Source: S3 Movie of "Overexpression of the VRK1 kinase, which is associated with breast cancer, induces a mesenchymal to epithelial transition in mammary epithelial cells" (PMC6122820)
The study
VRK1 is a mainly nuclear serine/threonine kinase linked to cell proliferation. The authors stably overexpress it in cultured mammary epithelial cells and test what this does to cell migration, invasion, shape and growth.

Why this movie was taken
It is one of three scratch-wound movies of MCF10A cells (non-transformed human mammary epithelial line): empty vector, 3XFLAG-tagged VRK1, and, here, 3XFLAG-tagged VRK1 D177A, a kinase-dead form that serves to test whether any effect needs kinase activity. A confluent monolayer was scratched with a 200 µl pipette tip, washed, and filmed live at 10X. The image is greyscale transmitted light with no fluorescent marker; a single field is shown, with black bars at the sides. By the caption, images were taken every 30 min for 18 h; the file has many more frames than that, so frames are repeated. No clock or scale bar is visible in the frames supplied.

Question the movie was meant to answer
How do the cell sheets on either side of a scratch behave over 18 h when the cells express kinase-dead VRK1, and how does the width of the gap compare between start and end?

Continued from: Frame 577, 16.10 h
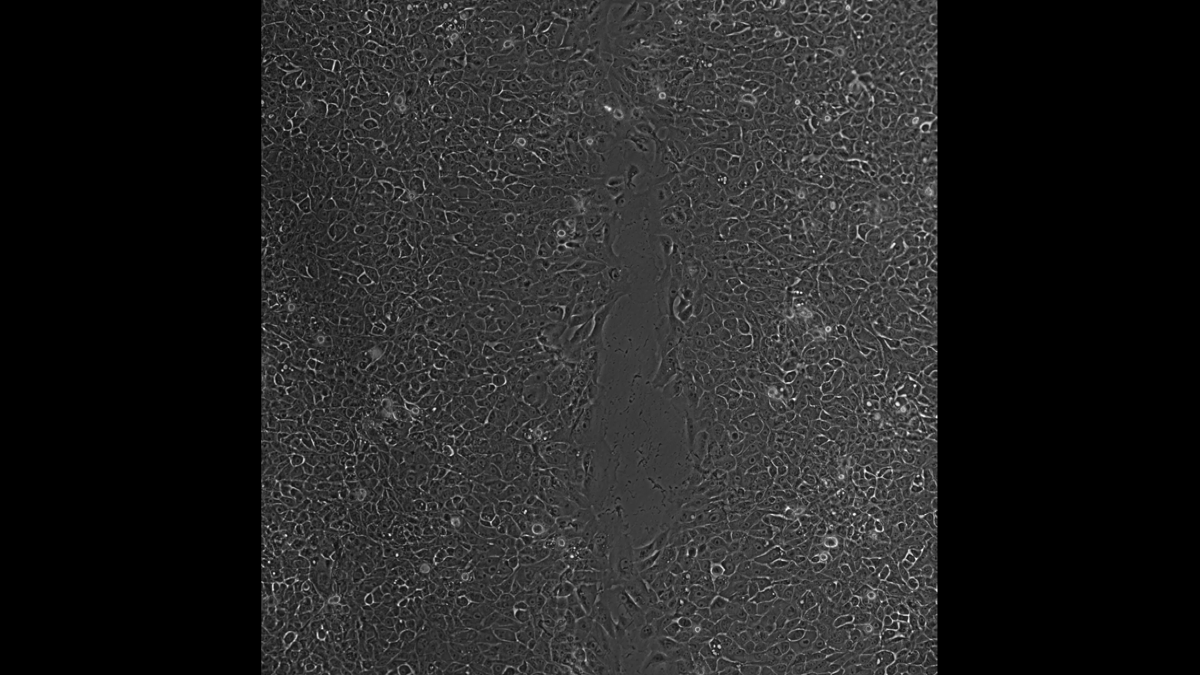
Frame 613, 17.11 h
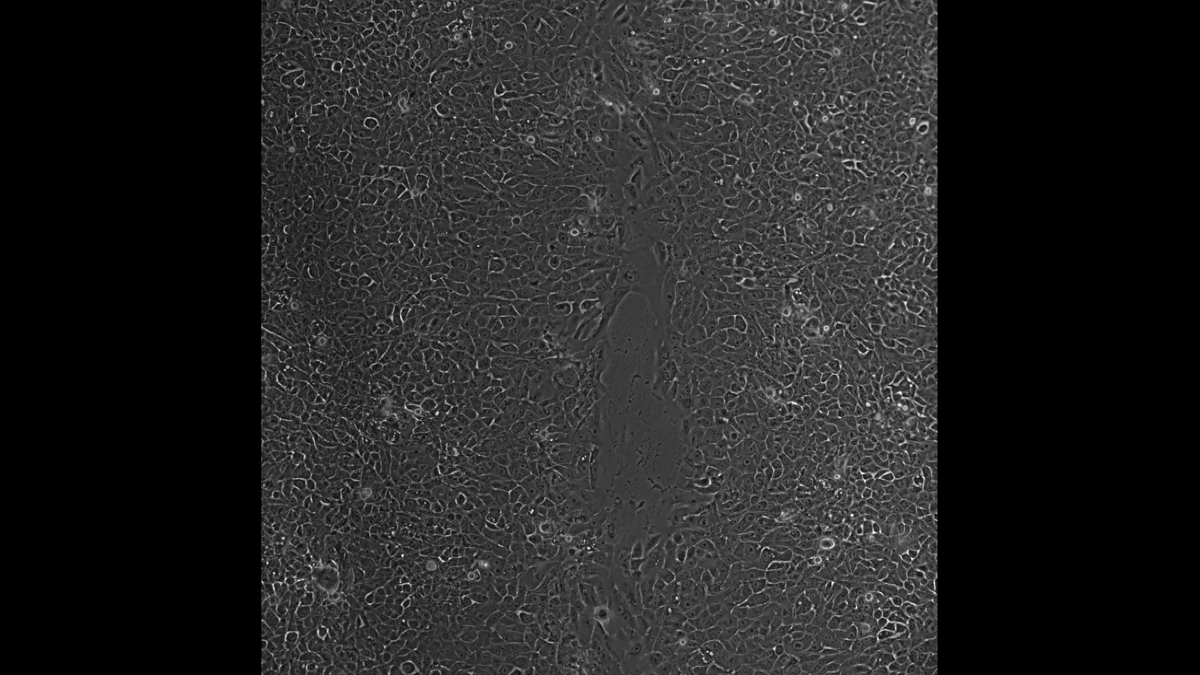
The wound is now closing chiefly lengthwise, as cells fill the channel between the upper bridge and the lamella that already crosses below it. By 16.60 h, lamella spans much of this channel, and the last bare patch within it is closed by 17.11 h. The smooth arch that borders the lamella below stays where it was, so the filling does not come from the arch contracting. A left-margin cell body moves into this new ground, which supports crawling and spreading. The former lone gap cell elongates and is flanked by spread cells, so it looks reincorporated. Cells also encroach from the bottom, leaving the open pocket roughly a third shorter and its middle slightly narrower.

The left sheet's frontal cells again shift most. The right sheet's cells beside the pocket move only about a third as fast, though those above and below keep nearly the left sheet's pace.

Deep in the left sheet, a large dark body gains a bright, ragged rim by 16.60 h, with neighbours gathered around it; extrusion, death or rounding of an enlarged cell are possible. A bright-rimmed round cell appears in the closed lower seam by 17.11 h, probably rounding for mitosis, though loosening remains possible.

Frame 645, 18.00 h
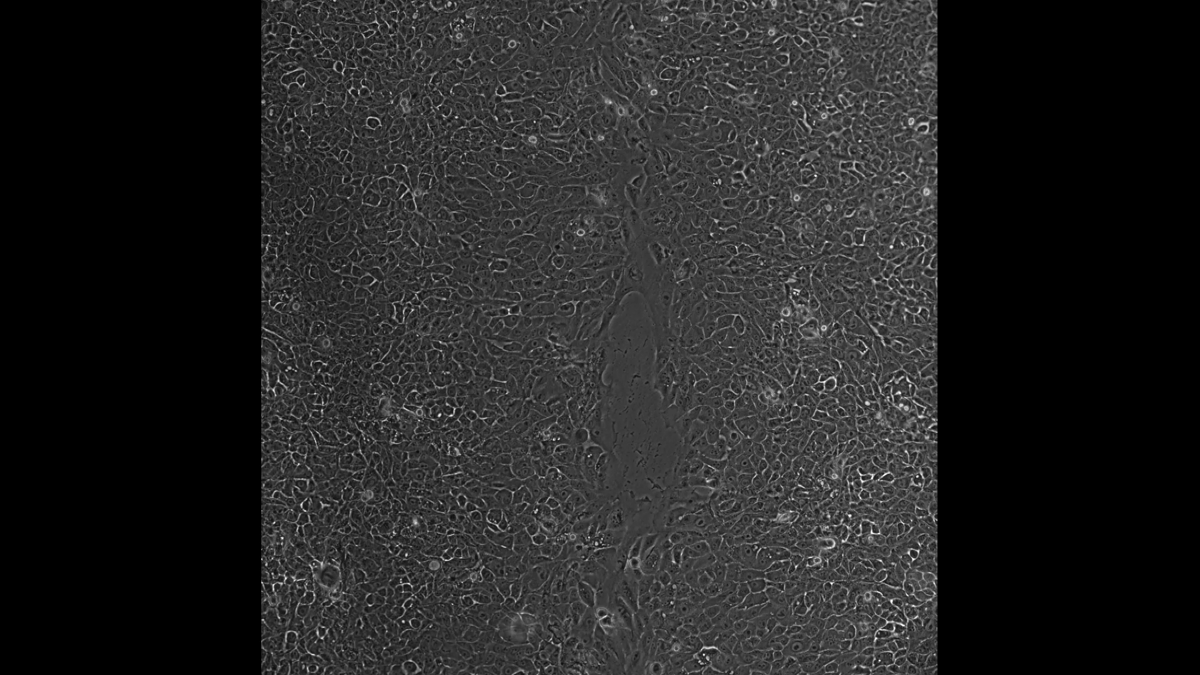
The sheets end the movie still closing, but from the sides rather than along the length: the arched edge below the upper bridge again stays in place, so a steadily contracting cable is not evident there. The remaining pocket narrows by several percent, mostly from the left, where frontal cells again shift wound-ward while right-sheet cells beside the pocket move less than half as far. The new positions appear in one step near 17.7 h. At the right margin, a bright crescent-shaped cell flattens into a broad, spread cell, probably as new adhesions form.

In the lower seam, the bright round cell is replaced by two dark-centred bodies with a bright furrow between them, most likely daughters of a division inside the newly closed tissue. Another compact bright cell appears above it.

From a gap a little over 40% of the field's width, only a pocket about a tenth wide at its broadest and a third of the field long remains. Cells captioned as expressing kinase-dead VRK1 can therefore nearly close the wound, mainly by visible collective migration and spreading. Any effect on speed needs independent vector and wild-type wounds.

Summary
MCF10A cells close a scratch as two epithelial sheets. Border cells spread and crawl onto bare surface and, through junctions, pull followers behind them. Rac-driven actin, integrin adhesion, E-cadherin and actomyosin tension probably power this, but none is labelled.

For the first 3 h or so, border cells mainly flattened and extended protrusions that often retracted, while followers hardly moved. Followers then sped up gradually, the left sheet first, then the middle of the right, whose lower part lagged until about 9 h. Frontal followers were fastest from about 9 to 15 h, at roughly a quarter of a cell diameter per half hour, with less movement deep inside. Leaders formed, turned and were replaced, with taut concave edges beside some of them. By 13.5 h opposing protrusions appeared to meet. An upper bridge was reinforced by 14.6 h and a lower one by about 15 h, after which cells filled the wound from its ends. By 17 h one pocket remained, still narrowing at 18 h. A few divisions are visible, at the edge near 7 h, within the sheets near 12 and 15.6 h, and in the closed seam at 18 h. Proliferation therefore adds some cells, but the sheets' advance is mainly migration.

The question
The movie answers its own part clearly: both sheets advance and nearly close the wound. The gap spans about 43% of the imaged width at 0 h, 37% at 5.03 h, 28% at 9.06 h and 16% across its middle at 13.53 h. At 18.00 h only a pocket remains, about 10% wide at its broadest and a third of the field long, with cells joined above and below.

It cannot answer the study's comparison. The deposited empty-vector movie shows an overlapping field of this same wound, cell for cell, so at least one of the two captions cannot match its movie and they are not separate conditions. The wild-type VRK1 movie is a different wound and closes more slowly: by cell texture its gap goes from 39% to 16% over the same images in which this one goes from 43% to 4%. That is one field each, so it only suggests slower closure with active VRK1. If this caption is right, D177A does not prevent closure; its effect on speed needs independent vector, wild-type and D177A wounds, replicates and protein-expression controls.

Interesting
1. Closure accelerates: the cell-dense front advances about four times faster between 9 and 13 h than in the first 5 h, and follower speed rises with it before levelling off. Followers may need hours to become mechanically coupled; in other epithelia followers also pull on future leaders before these emerge (PMC6110746). I am confident of the acceleration, less so of its cause. Cell tracking with traction-force imaging and an ERK reporter, with or without E-cadherin blockade, would test this.

2. The wound closes by bridging, then inward filling. The arched edge below the upper bridge stays put from about 15.6 h to the end while cells fill the channel above it, so crawling may matter more than a contracting cable, as is usual for large gaps on matrix (PMC4510701). I am fairly sure of the geometry, but not the forces. Live actin and myosin imaging, laser cutting of the arc and Rac or ROCK inhibition could separate them.

3. Leaders are short-lived, and one edge cell seems to separate from its margin by 14.06 h before rejoining cells near the upper bridge. Leadership may be a passing state with loosened junctions. Confidence is moderate, because identities blur between 30-min images. Faster imaging of mosaic nuclear and E-cadherin labels, in verified lines, would show leader lifetime and any VRK1 effect.

